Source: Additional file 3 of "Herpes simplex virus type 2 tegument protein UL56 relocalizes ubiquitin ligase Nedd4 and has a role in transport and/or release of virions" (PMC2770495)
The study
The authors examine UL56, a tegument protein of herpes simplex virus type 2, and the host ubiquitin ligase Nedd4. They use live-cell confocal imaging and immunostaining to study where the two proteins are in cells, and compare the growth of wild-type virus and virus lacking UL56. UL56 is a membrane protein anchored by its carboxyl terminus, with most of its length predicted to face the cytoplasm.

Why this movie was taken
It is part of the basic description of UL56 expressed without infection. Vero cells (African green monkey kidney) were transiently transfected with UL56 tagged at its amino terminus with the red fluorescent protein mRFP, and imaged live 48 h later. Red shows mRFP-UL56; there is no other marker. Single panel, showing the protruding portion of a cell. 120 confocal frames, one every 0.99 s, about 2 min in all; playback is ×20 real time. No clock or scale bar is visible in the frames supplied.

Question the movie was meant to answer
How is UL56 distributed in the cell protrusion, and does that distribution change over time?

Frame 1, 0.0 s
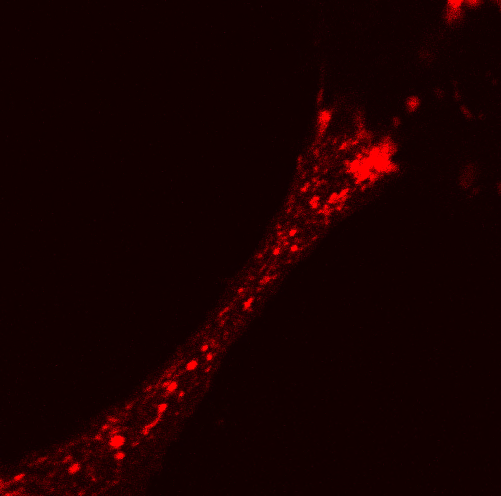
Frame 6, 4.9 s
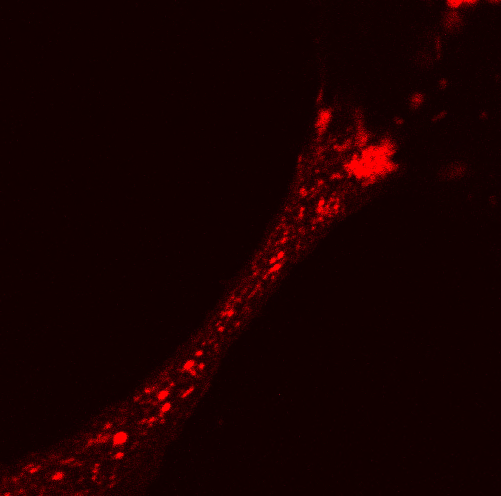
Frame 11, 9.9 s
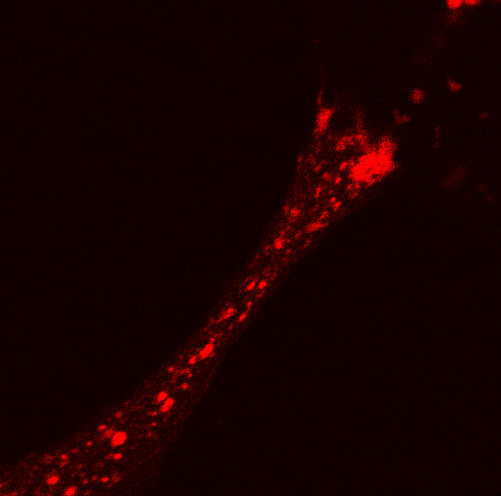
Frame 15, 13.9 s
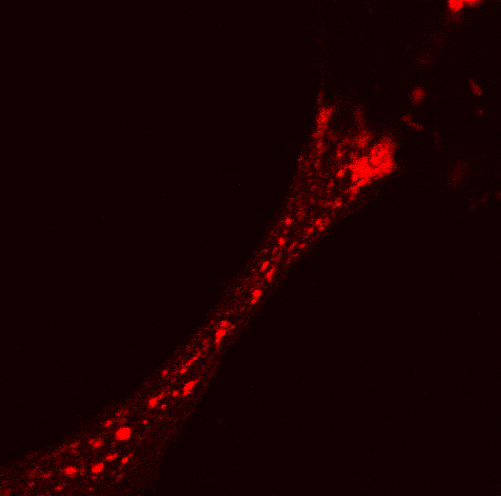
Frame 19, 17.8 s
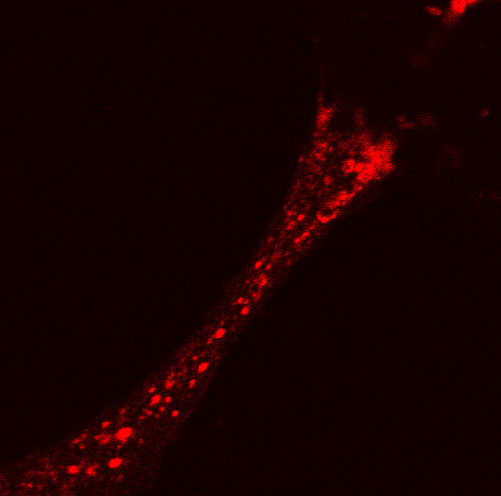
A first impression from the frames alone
The distal mass loosens early while a nearby thin process stays bright and sharp, suggesting real dispersal before later defocus. Seen: between 0 and about 35 s the mass changes from a solid lobed body to a granular patch, with rows of puncta along the adjoining flare edge. Over the same time, and to about 46 s, the base of the other thin process remains distinct and bright, and flare puncta are still resolved. General blur of both mass and processes becomes obvious only from about 50 s. The summary used the equal total loss in mass and processes to favour focus loss, but the timing appears different. Inference: there may be two phases, membrane clusters loosening or leaving first and focus loss later. The mass may sit at a different height from the process, so local defocus is not excluded, and early saturation hides part of the mass's true loss.

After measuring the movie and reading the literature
Viral protein clump dims; break-up not shown
In one cell, a bright clump of a herpesvirus protein at the tip dims within half a minute, but its apparent break-up is largely what an over-bright display would show on simple dimming, and no net departure of particles was counted, so the cause remains undecided.

The test that would settle this cannot be run: there is one optical plane and the mass begins saturated. One of my own tests, blur of the neighbouring thread, also failed to support early defocus. What follows concerns one mass in one cell.

UL56, a membrane-anchored herpesvirus protein, rides on small vesicles, many of them packed into a bright mass at the end of a protrusion. The first reader saw this mass loosen by 35 s beside a process that stayed bright and sharp, and inferred dispersal before defocus.

The dimming is real: the mass keeps 68% of its mean signal at 35 s, when the average of the process base is still 97%. Puncta rows are seen beside it.

The two contrasts used to infer dispersal are weak. The process average is a cancellation: its brightest pixels fall to 68% by 20 s, while dim ones rise to 135%; 8 of 12 bright process blocks and 45 of 90 bright mass blocks have lost a fifth by then. And the solid look is partly display. A quarter of the mass starts clipped, and brightening the granular frames 1.6-fold and re-clipping them nearly restores the early mean, texture and clipped fraction.

Departure is not seen in the counts. Under four tracking settings, 0 to 7 tracks leave the mass and 2 to 9 enter. The loss distal to the neck needs about 2.4 pixels per second of net inward flow; 95 tracks give 0.34, an interval including zero, though added inward spots were detected. Tracking in a saturated cluster is poor, so carriers may be missed.

Yet early blur is not shown either. Puncta sizes hardly change through frame 48, in the flare or elsewhere, and the thread's apparent widening is not consistent band by band. The mass edge stays crisp to 40 s. This favours the first reader's timing, with general blur later, but not lateral dispersal as the cause. The proximal cell and the other UL56 movie do not fade, against general bleaching.

My leading account, a shift in depth between section and tip, is inference at about 40%; in-plane unloading about 25%; clusters moving in depth about 20%; the rest local bleaching, fusion or mixtures.

The source paper reports the tip accumulation and two-way traffic and reads the accumulation as mild plus-end preference; the passages read do not mention its loss, and Figure 1C resembles an early frame. KIF1A, reported to bind UL56, also gathers at Vero protrusion tips. What remains is a caution: in this one movie the in-plane accumulation does not last two minutes.

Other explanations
1. Real early unloading in the plane, focus loss later (first reader). For: puncta rows beside the mass; crisp puncta and edges early; 20 retrograde against 10 anterograde long tracks in the shaft, 0-48 s (binomial about 0.1). Against: under four tracking settings, tracks leaving the mass number 0, 3, 0 and 7, entering 2, 9, 3 and 9; flare/mass tracks 13 anterograde against 5 retrograde; tracked flux covers about 14% of the loss, about 36% at its limit. Tracking inside a saturated mass at 1 frame/s is weak, so fast, dim or merged carriers could be missed. About 25%.
2. Clusters or membrane moving in depth within the tip, true biology but not lateral dispersal. For: local loss with crisp neighbours. Against: nothing decisive; untestable in one plane. About 20%.
3. Local bleaching, fusion or quenching. Against: proximal field and movie 2 do not fade, though movie 2's scan settings were not matched. About 10%.
4. Other or mixed causes: about 5%.
5. Repeated frames: excluded. Saturation accounts for the texture change, not for the intensity loss, which it hides.

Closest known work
Nearest opened: PMC10883806 (passages). HSV-1 particles and EmGFP-KIF1A accumulate at tips of Vero protrusions, KIF1A also without infection; UL56 is reported to bind KIF1A. Same: tip accumulation in Vero cells. Differs: UL56 not imaged and no fast loss in the passages read. Left as new: only that this one UL56 accumulation dims within two minutes, cause unknown.
PMC2770495 (source, passages read): same cell; reports accumulation and two-way movement, not the loss.
PMC7318612 (opened at passages): axial shifts alter intensity of small structures in single-plane imaging; two-photon brain imaging, so an analogy only.
PMC2922189 (opened at passages): UL56 and Itch in vesicles; no protrusion dynamics in passages read.
PMC2908741, PMC12772503 (abstract openings only): vesicle exchange between terminals and axonal circulation, kin of a real dispersal reading.

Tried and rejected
Thread as focus marker: I first took its dimming and widening as early defocus; withdrawn after band-by-band fits. Process-base box mean as a stable control: rejected. Mass contrast as sharpness: rejected, governed by clipping. Clipping all regions at 100 makes mass core and process peak nearly simultaneous (below 80% at 53 and 47 s) but discards the bright signal. Kymograph lag correlation: peak mostly at zero. Local time-to-75% map: patchy. Exit counting depends on linking distance: 0 or 3 at one threshold, 0 or 7 at another. Movie 2 as a repeat: no comparable mass.

